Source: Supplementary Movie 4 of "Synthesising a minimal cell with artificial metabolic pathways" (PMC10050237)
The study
The authors work with giant unilamellar vesicles (GUVs), not living cells. The membrane is AOT, a surfactant, plus cholesterol (9/1). Glucose oxidase and peroxidase in the surrounding solution use D-glucose and oxygen to polymerise aniline on the membrane. The study tests how this chemistry, with a supply of membrane molecules, affects the vesicles.

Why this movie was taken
It is an additional example of the full system. GUVs were loaded with 100 mM sucrose and placed in 100 mM fructose containing aniline, both enzymes and 3 mM AOT; the membrane lets fructose through more readily than sucrose. A micropipette delivers D-glucose with AOT micelles and SDBS + cholesterol micelles. Here it was applied by hand twice, at about 0–30 s and 95–115 s. Phase contrast, one panel, no fluorescent marker. The printed clock gives time since injection began (0 to 131 s). Scale bar 10 µm. A white arrow points at one GUV in the first frame, probably the target, though the text does not say so.

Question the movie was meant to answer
How do the targeted vesicles behave during each injection and in the interval between?

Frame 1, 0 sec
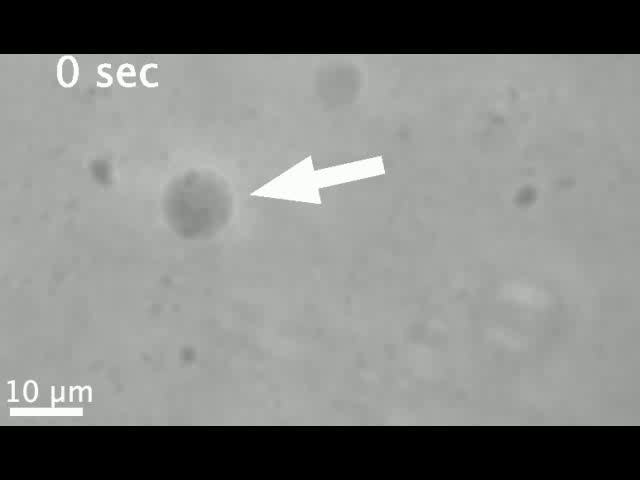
The system is a phospholipid-free mimic of a cell: a giant vesicle whose membrane of AOT, an anionic surfactant, and cholesterol encloses sucrose, with the working enzymes outside. When D-glucose arrives, glucose oxidase should use it with oxygen to make hydrogen peroxide, which peroxidase then spends on oxidising aniline. AOT's negatively charged sulfonate heads probably gather the anilinium and template the growing polyaniline, tying the reaction to the membrane surface. The injected micelles supply AOT and cholesterol, which can add membrane area; in earlier work, AOT vesicles running this polymerisation grew when fed AOT micelles, and divided when the bilayer was made asymmetric, for instance with cholesterol (PMC9224789). Volume has its own route: fructose leaks in faster than sucrose leaks out, so water should follow and swell the vesicle. The experiment probes how these two balance, since surplus area permits deformation and perhaps division, while surplus volume keeps a vesicle round and tense.

At time zero the arrowed vesicle is a sphere about 9–10 µm across, with no bud, neck or visible slack membrane, so it has little obvious spare area. Its dark lumen and bright halo fit retained sucrose, which is optically denser than the fructose outside. Small darker patches within its outline could be enclosed vesicles or material on its surface. A smaller, fainter round vesicle nearby is probably out of focus. No response to feeding is visible yet.

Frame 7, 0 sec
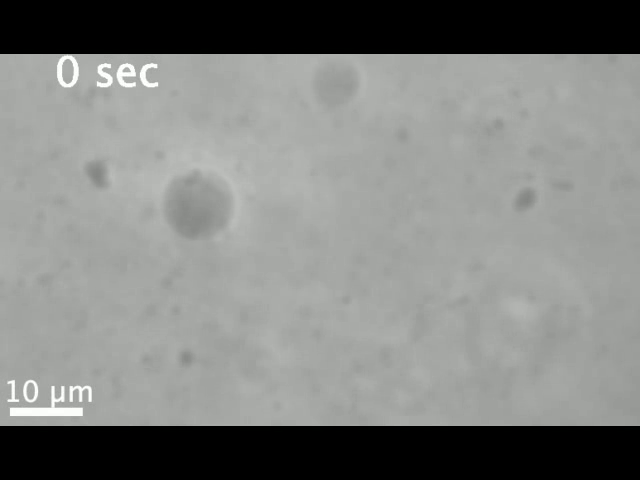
The target vesicle has not visibly responded yet, as expected with the clock still at 0 sec. Any glucose and micelles leaving the pipette have had less than a second to reach the membrane, be oxidised or insert. The vesicle keeps its diameter of about 9–10 µm, its round outline and its dark lumen, so neither membrane area nor volume has measurably changed and the sucrose appears to be retained. This makes a useful baseline for later changes in shape.

The lumen now looks more even, with one small dark body still near the rim. The broader patches noted earlier were therefore probably mobile or out-of-focus material, or image noise, rather than fixed internal structure. The smaller vesicle nearby is also still round. Particles around the vesicles have shifted only slightly, which thermal motion or gentle drift could explain, so there is no clear sign of strong flow from the pipette.

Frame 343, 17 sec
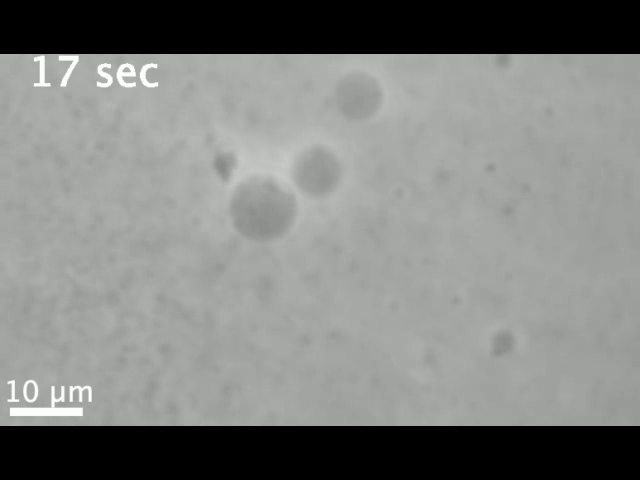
The target vesicle buds off a daughter. After about 3–5 sec it looks slightly pointed at one end, at the limit of what can be resolved, as if membrane area were starting to exceed what its volume needs. At 5 sec a broad-based lobe rises from that end; by 6 sec a waist separates it, and by 7 sec it is a sphere about 5 µm across. In the same two seconds the target shrinks from about 9.6 to 9.0 µm, losing the volume of a sphere a little over 5 µm wide. That match favours division over a neighbour drifting in from another depth, although the lobe is faint, lying slightly out of the target's focal plane, and the neck itself is not resolved. Making two spheres from one this way needs roughly 15–20% more membrane but no extra volume; the injected AOT and cholesterol probably supply it, unless the vesicle held area in reserve. Release of an enclosed vesicle is less likely, because it should leave the outer membrane slack.

The daughter then shifts around the target's edge in apparent contact, sharpens after about 14 sec and stands beside it by 17 sec at about 6.5 µm. The target meanwhile holds at 9.0–9.2 µm, so if the daughter has really swollen, the volume came from outside, as fructose entry would allow; its early blur makes the amount uncertain. A dark aggregate closes in on the target, probably carried by injection flow. Both lumens stay dark, so sucrose is still largely retained.

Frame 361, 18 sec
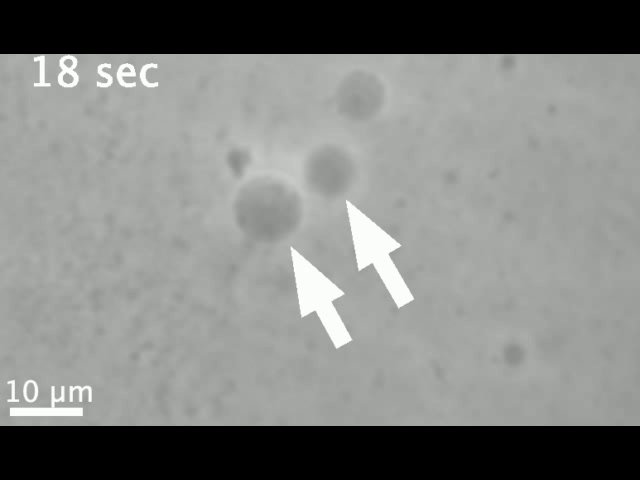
The two vesicles are now separate bodies moving apart. Over about a second the clear gap between them widens from roughly 1 to 2 µm, with no visible neck or tether. The smaller one moves most, nearly 2 µm, and the nearby aggregate travels a similar distance the same way, while the target shifts less than 1 µm. Injection flow is therefore probably carrying them unequally, rather than membrane forces pushing them apart.

The authors now mark both vesicles where they first marked one, which suggests they read them as a pair arising from the original. That agrees with the lobe that grew from the target's rim and with the target's matching loss of volume. The moment when the last connecting membrane was cut cannot be seen: it could have come soon after the lobe rounded up, or only as the gap opened.

Both keep their sizes, about 9 and 6.5 µm, and their dark lumens, so each remains sealed around sucrose.

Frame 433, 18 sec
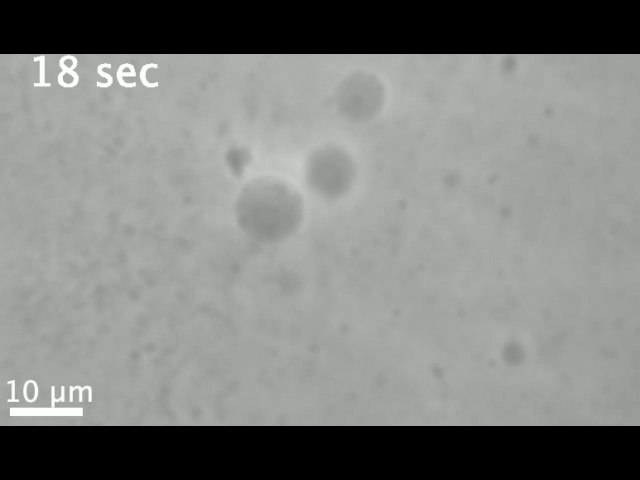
The vesicle pair shows no real change here, because the clock stays at 18 sec while the movie is held still to show the arrows. That apparent stillness says nothing about membrane stability; only the last frame, just after motion resumes, is new, and it covers less than a second.

In that moment both vesicles stay round, at about 9 and 6.5 µm, with dark lumens, so neither has burst or lost much sucrose. Their gap remains about 2 µm with no visible neck, and the target shifts by only about 0.2 µm, consistent with slight drift. Any micelle uptake or polyaniline formation at the membrane would be too small to see over so short a time.

A third, unmarked vesicle nearby is also about 6.5 µm wide. It was present before the target divided, so it is not a product of this division and offers a comparison for any later swelling of the daughter.

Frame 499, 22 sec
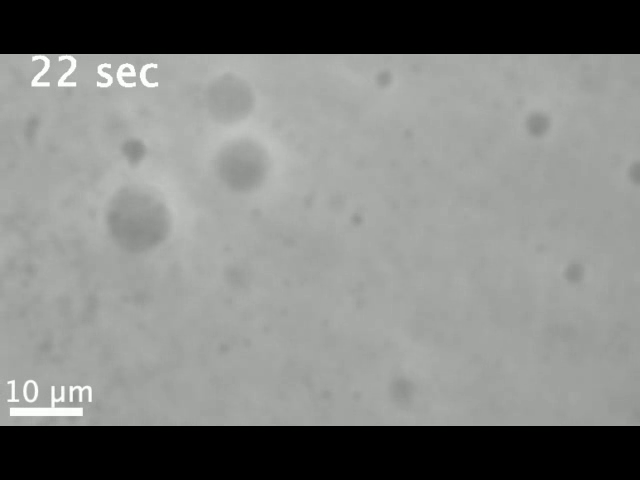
The vesicle pair has fully parted. The centres of the two vesicles move from about 10 to 16 µm apart in four seconds, and the gap between their membranes widens from 2 to about 8 µm. No tether is visible and neither vesicle is drawn out toward the other, so any connecting membrane would have to be very thin and slack. The separation runs through the whole interval. The final shared jump is probably the stage recentring, because the unrelated particles shift too.

The smaller vesicle moves away from the target while closing on the third, unmarked one. Uneven flow from the continuing injection probably explains this better than repulsion between the pair.

Both remain round with dark lumens, so sucrose is retained. The daughter widens from about 6.6 to 7.1 µm, roughly a quarter more volume, while the target stays near 9.1 µm and the third vesicle near 6.6 µm. This small gain is what fructose and water entry with fresh membrane would give, though it is only just above the measurement error. The target's rim shows small, shifting dark patches. These could be enclosed vesicles, adhering particles or polymer deposits, but softening focus makes them uncertain. There is no bud or constriction suggesting another division.

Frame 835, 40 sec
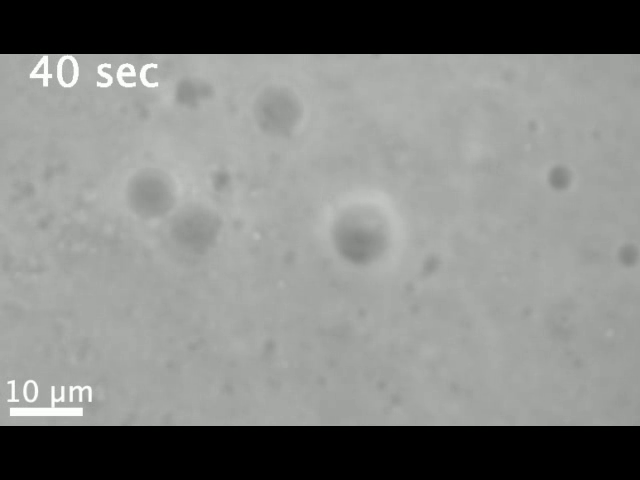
The target vesicle divides a second time as the first injection ends, and this time the budding lies almost in focus. At 27 sec its rim swells into a shoulder, which becomes a broad lobe within half a second; by 28 sec a waist divides the two bodies, and by 29 sec the lobe is a sphere about 5 µm across just touching the target. The target meanwhile shrinks from about 9.1 to 8.55 µm, losing the volume of a 5.1 µm sphere. The bud therefore takes its contents from the target, and the split needs almost 20% more membrane but no new volume. That makes arrival from another depth or release of an enclosed vesicle unlikely, although the final neck is too fine to resolve.

The new daughter turns pear-shaped at about 30 sec, its tail running into a dim elongated body beside the pair, and is round again by 31 sec at about 6 µm. Taking up a membrane tubule could explain both changes, but debris passing behind would look similar. By 36–37 sec it measures about 6.5 µm while the target holds at 8.5 µm, so it is swelling with water from outside, probably following fructose. It stays in near contact with the target.

The first daughter moves from 16 to about 20 µm away by 25 sec, then recedes slowly, supporting injection flow as the driver. It also swells, to nearly 8 µm by 40 sec. Dark spots recur on the target's rim, so they are probably attached or enclosed bodies. Its smaller, paler look at 40 sec is defocus, not shrinkage.

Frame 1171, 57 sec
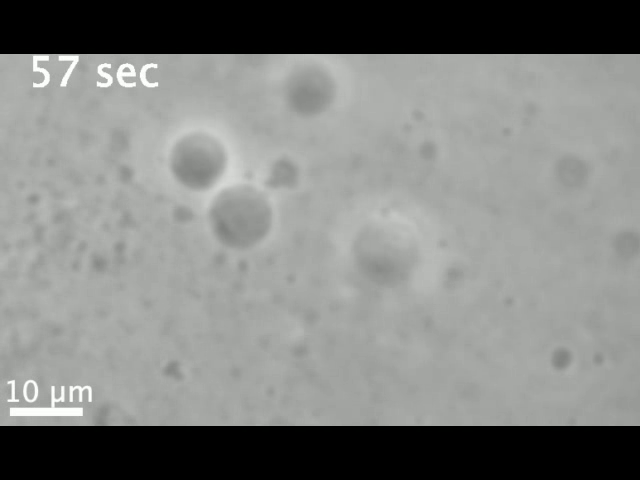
With injection stopped, the vesicles enter a quieter phase in which division pauses but the daughters keep swelling. No new large sphere appears beside the target, and neither it nor its companion visibly buds or constricts; the target, whenever sharp, holds at about 8.5 µm and stays round with no visible slack membrane.

The companion, the second daughter, widens from about 6.7 to 7.5 µm between sharp views, and the first daughter from about 7.9 to 8.2 µm by 52 sec. The target does not widen under the same changes of focus and the unmarked third vesicle hardly does, so defocus alone does not explain it. Fructose carrying water inward is the likely source of volume, and leftover micelles could supply the extra membrane that lets the spheres enlarge without bursting.

The companion overlaps the target in projection at 45 sec, so the two probably lie at different depths. By 52 sec a gap of about 1.5 µm opens between them and then holds, with no neck visible, so they are probably free of each other, though a thin tether remains possible. Residual flow probably parts them, since nearby vesicles also shift unequally. Small dark bodies persist on the target's rim, and all the vesicles keep dark lumens, so sucrose still appears largely retained.

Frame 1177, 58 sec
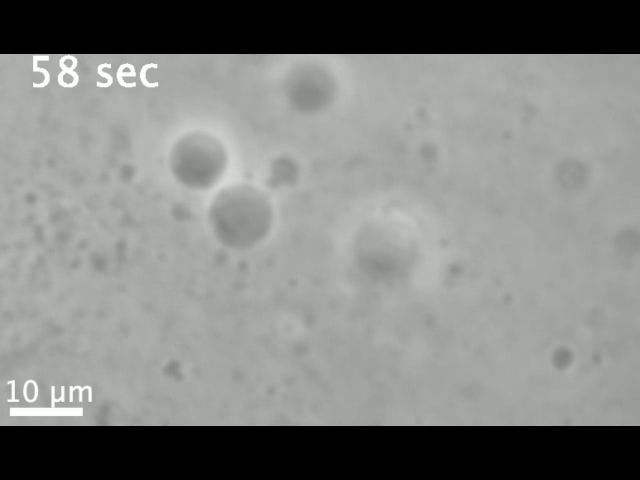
The vesicle system is essentially unchanged over this second of the pause between injections. The target stays round at about 8.5 µm and its companion at about 7.5 µm, with dark lumens and a steady gap of roughly 1.5 µm. Neither shows a bud, neck or visible slack membrane. Continued micelle uptake, polyaniline formation or fructose entry cannot be excluded, because their effects over one second would probably be too small to resolve.

The small particles nearby shift by a few tenths of a micrometre in differing directions, while the pair barely moves. That pattern fits thermal motion, which displaces small bodies more than large vesicles, and suggests that injection flow has largely died away. The steady gap would suit two free vesicles in still fluid, but it cannot rule out a thin tether. The dark patch on the target's rim keeps its place, supporting an attached or enclosed body, although it looks fainter here.

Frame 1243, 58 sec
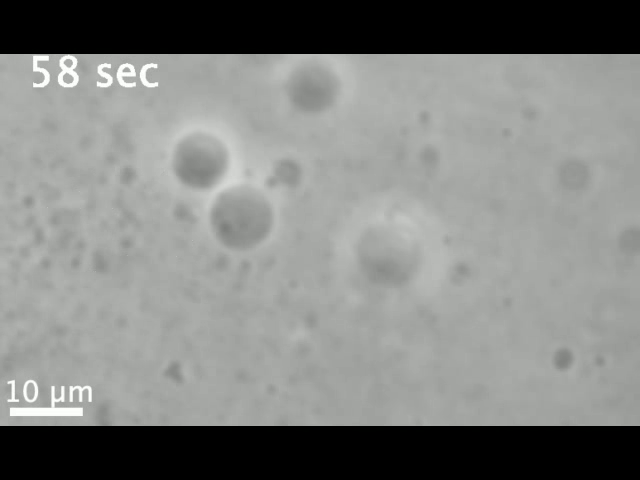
The vesicle pair does not visibly change here, because the movie is again held still at 58 sec while arrows mark the target and its companion. Only the brief motion around the hold is informative: both vesicles stay round, at about 8.5 and 7.5 µm, with a gap near 1.5 µm and no neck, and they shift about 0.2 µm together with other vesicles, as slight drift would produce.

The arrows suggest the authors read these two as another pair produced from the target, which fits the lobe that grew from its rim at 27–29 sec. Their present sizes are not the sizes at division: the companion was then about 5 µm wide and matched the volume the target lost. It has since roughly tripled its volume and doubled its area while the target kept its own, so growth after birth, rather than the division itself, carries most of the cost in membrane and water. Fructose entering with water should dilute the sucrose and weaken the contrast, yet both lumens remain dark. The smaller companion looks darker than the target, which is unexpected if they share one original lumen, although different focal depths could explain it.

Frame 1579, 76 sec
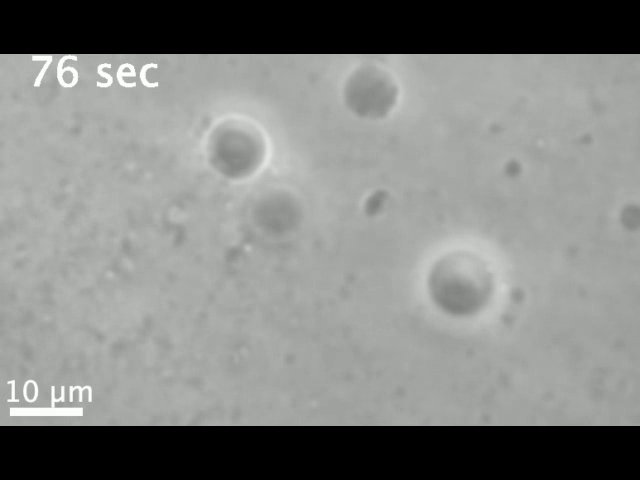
The vesicles stay undivided through this rest period, with no sign of slack membrane, budding or constriction, while both daughters go on swelling. The target fades to a small, pale disc at 64 sec, regains its roughly 8.5 µm outline and dark lumen by 67 sec, then fades again at 76 sec. Real leakage or shrinkage would not reverse so fast, so this is refocusing. The large vesicle farther away, which is the first daughter, sharpens as the target blurs, which confirms that they sit at different depths.

Compared only when sharp, the first daughter widens from about 8.5 µm at 63 sec to 9.0 µm at 76 sec and is now larger than its parent. The companion's apparent width swings with focus, but its sharp views beside a focused target give about 7.5 µm before the blur and about 8.2 µm after it. The target does not widen, so the daughters are taking in water and membrane that it is not; fructose entry and leftover micelles are the probable sources.

The pair's centres drift from about 9.5 to 10.5 µm apart with no visible neck, consistent with free vesicles in slow flow. After 73 sec the first daughter moves several micrometres farther from them, probably in uneven flow. Another unmarked vesicle looks scalloped at 76 sec, perhaps from adhering bodies or deposits, though one view cannot settle this.

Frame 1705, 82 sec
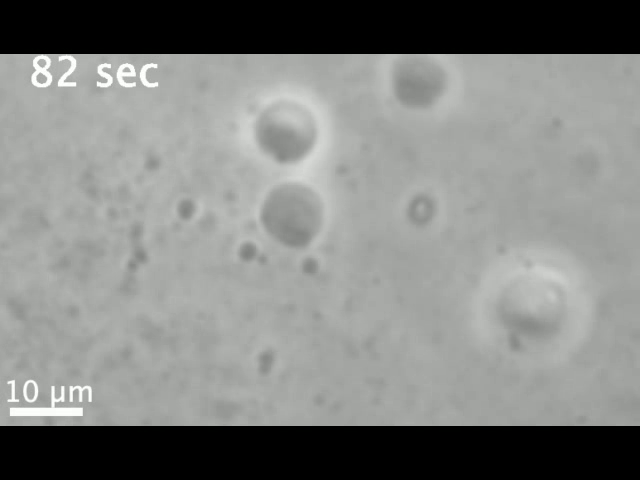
The pair stays intact and undivided in this rest period, while slow flow shifts the two vesicles relative to each other. Refocusing between 79 and 80 sec restores the target to about 8.5 µm, still round with a dark lumen, so its paleness was not leakage. The first daughter, farther away, fades as the target sharpens, as expected if it lies at another depth; when sharp at 77–78 sec it measures about 9 µm.

From 80 to 82 sec the companion swings part-way around the target. Over the whole interval their centres separate to about 11.5 µm, with no visible neck. Other vesicles drift the same way as the companion while the target lags, so unequal flow probably explains the parting. A slack tether cannot be excluded.

The companion now measures about 8.4 µm in sharp frames, matching the target that produced it. It keeps its round outline, so membrane and water have been added together: probably micelle-derived AOT and cholesterol, and water following fructose. The dark patch on the target's rim darkens and reaches the outline by 82 sec, so it is probably an attached or enclosed body; a small bud cannot be excluded.

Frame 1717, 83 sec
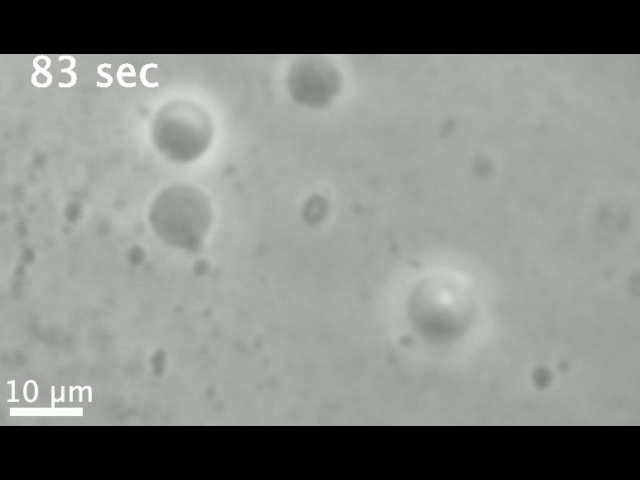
The vesicles come through a quick stage recentring intact and still undivided, during the pause before the second injection. Nearly everything shifts about 15 µm together and is smeared mid-move, so that jump is the stage, not a vesicle response. The centres of the target and its companion remain about 11.5 µm apart. Relative to the target, the companion slips sideways by about 1 µm with no neck visible, as two free vesicles would in uneven flow. The distant vesicle slips about 2 µm against its surroundings and leaves behind a small dark body near its rim, so that body was not firmly attached.

The target stays about 8.5 µm wide. Its rim body, about 2 µm across, now projects slightly past the outline, so it is probably attached outside or lying over the edge, rather than fully enclosed as I had allowed. A small bud is possible, but no neck or growth is resolved. The target looks paler than its companion, which is more likely focus than sudden sucrose loss.

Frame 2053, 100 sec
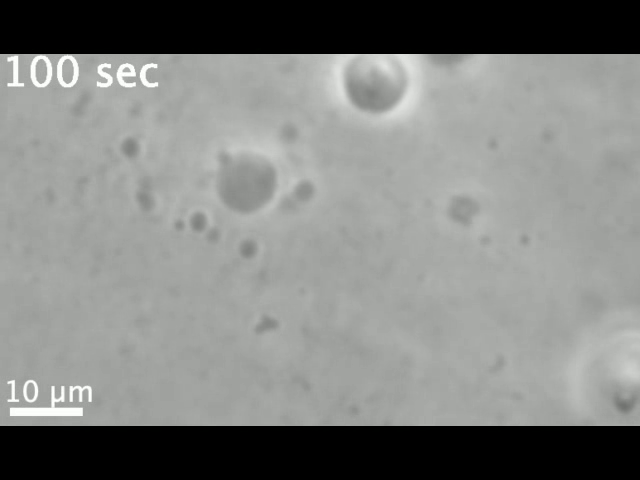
The pair parts much as the first pair did, and small bodies gather at and leave the target's rim around the start of the second feed. The two centres stay near 12 µm apart until about 90 sec, then widen steadily to roughly 21–22 µm by 100 sec. No neck is visible and neither vesicle stretches, so flow probably carries apart two free vesicles. The companion, with a sharp outline for most of this, grows from about 8.3 to 9 µm, so its swelling continues while the target stays near 8.5 µm.

Dark bodies about 2 µm across sit on the target's rim already at 90 sec, one of them touching it until about 93 sec and standing clear by 95 sec, and beads line the rim at 95–97 sec. At 97–98 sec the outline turns faintly angular, and a small knob projects from the rim from about 99 sec. These could be small buds, attached vesicles working loose or nearby debris swept past; defocus at 86–89 sec prevents tracing them. One such sphere would cost the target only about 6% of its membrane, too little to show in its diameter. Because both the parting and the first small bodies precede the nominal 95 sec, they cannot be credited to the second feed alone; residual flow, leftover micelles or imprecise hand timing may contribute. Both lumens remain dark, and no new large sphere appears.

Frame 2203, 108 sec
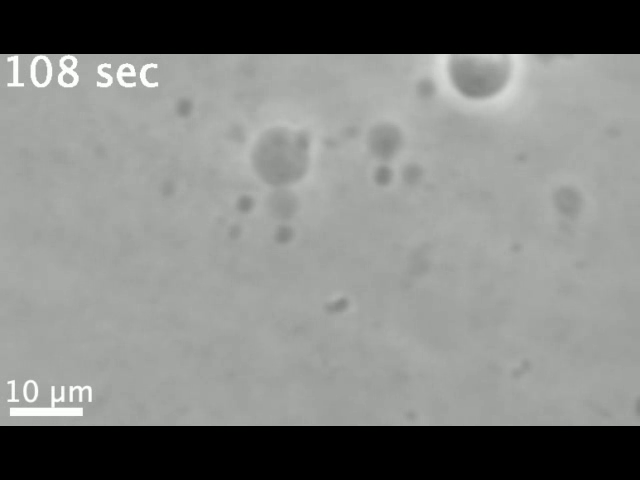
The target vesicle produces two more spherical neighbours during the second injection. The first rises as a faint lobe from its edge at 101 sec, rounds up and stands clear by 103 sec at about 4.4 µm, then lies about 14 µm away, centre to centre, by 108 sec. The second swells from another part of the rim: a cap about 2 µm wide at 105 sec reaches about 4 µm by 107 sec and still nearly touches.

The target narrows from about 8.4 to 8.1 µm across the first release and to about 7.9 µm with the second. The first loss matches the first sphere's volume; the second is smaller than its sphere would need, but within measurement error over the two together. As in the first feed, sphere and target are best read as one body dividing, with membrane added by the micelles and little or no new volume. The daughters are smaller than the 5 µm ones of the first feed. Both lobes lie slightly out of focus, so no fine neck is resolved.

A dark body crosses the target's face from 104 sec to its rim by 108 sec, so it is mobile, or the vesicle rotates. A nearby small pair overlaps, then separates again, which is not division. The older companion drifts about 30 µm away, probably in injection flow.

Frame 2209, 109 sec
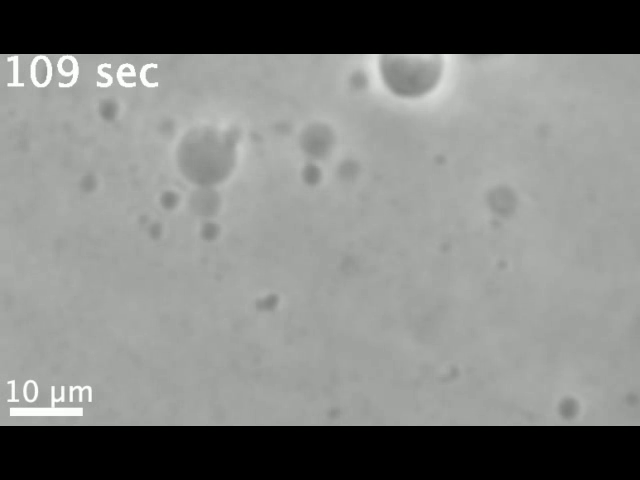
The second injection's cluster around the target stays together, and one more small body works its way out at the target's rim. The dark body seen at the edge now projects past the outline, its centre moving from about 3.5 to 4.5 µm from the target's centre. It may be a small vesicle or particle sliding off the target's upper or lower face, or a bud tilting into view; no neck is resolved, so neither can be excluded.

Most of the roughly 9–10 µm common shift is stage recentring, since distant vesicles share it. Relative to the target, the first new neighbour recedes from about 14 to 15 µm, while the second stays in apparent contact. Bodies nearer the target shift about 1 µm more than distant ones, as uneven flow would cause.

The target remains near 8 µm, and its two neighbours about 5 and 4 µm. Their still-dark lumens suggest retained sucrose, with no resolved growth or constriction in this second.

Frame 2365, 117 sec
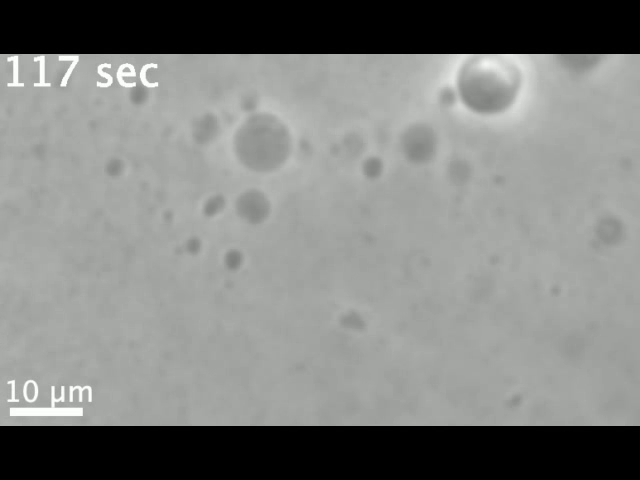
The target vesicle sheds or releases more small bodies as the second injection ends, and ends up ringed by separate spheres. The dark body at its rim is clear by 110 sec, trailing a smaller bead toward the target as a short tether might, and is about 12 µm away, centre to centre, by 117 sec. A mottled body about 4 µm wide darkens just outside the rim from about 111 to 113 sec, and another, 2–3 µm wide, shows faintly on the rim from 112 sec and sharpens by 116 sec. Neither is caught as a lobe, so they could be buds formed out of focus or bodies coming into view. The contacting neighbour parts slowly, leaving a gap of about 2.5 µm with no visible neck. The first neighbour recedes from about 15 to 21 µm, then pauses after 116 sec, matching the nominal end of injection and implicating flow.

The target remains round at about 8 µm. Its two main neighbours, about 5 and 4.5 µm, now carry roughly three-quarters of its membrane area; since both grew from its rim, inserted AOT and cholesterol or stored membrane must account for much of this.

The target is paler than a similar-sized vesicle farther off, which is the older companion. Sucrose loss or dilution is possible, but different focal depths could explain it.

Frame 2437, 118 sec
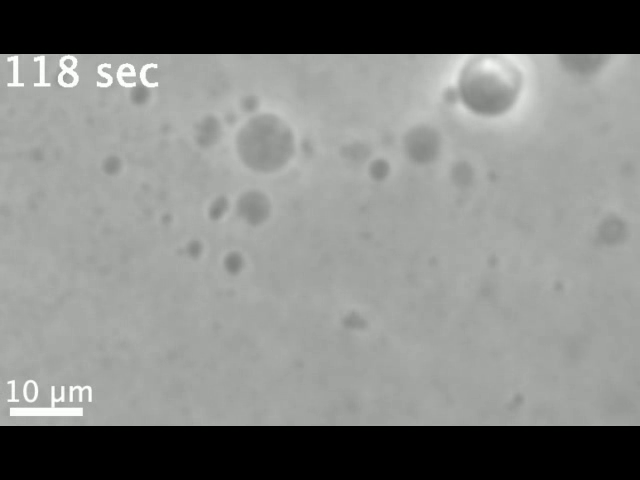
The vesicle cluster barely changes because the movie is held at 117 sec while arrows mark the target and three neighbours. Only the brief motion around the hold is informative. The target stays round at about 8 µm, with no bud or neck, and the marked neighbours remain separate: two near 5 µm and a third, mottled one near 4 µm. Most bodies drift a few tenths of a micrometre while the pair distances hold within about 0.3 µm, which fits weak residual flow now that feeding has stopped.

The heavier arrow suggests the authors read the target as the parent and the others as its products. For the two larger ones this fits the lobes seen growing from its rim; the mottled one appeared beside the rim without a visible lobe, so its origin is less certain. Together, those three carry roughly as much membrane as the target itself, but only about 60% of its volume. Small daughters therefore demand mainly area, which micelle-derived AOT and cholesterol could supply, with stored membrane as an alternative.

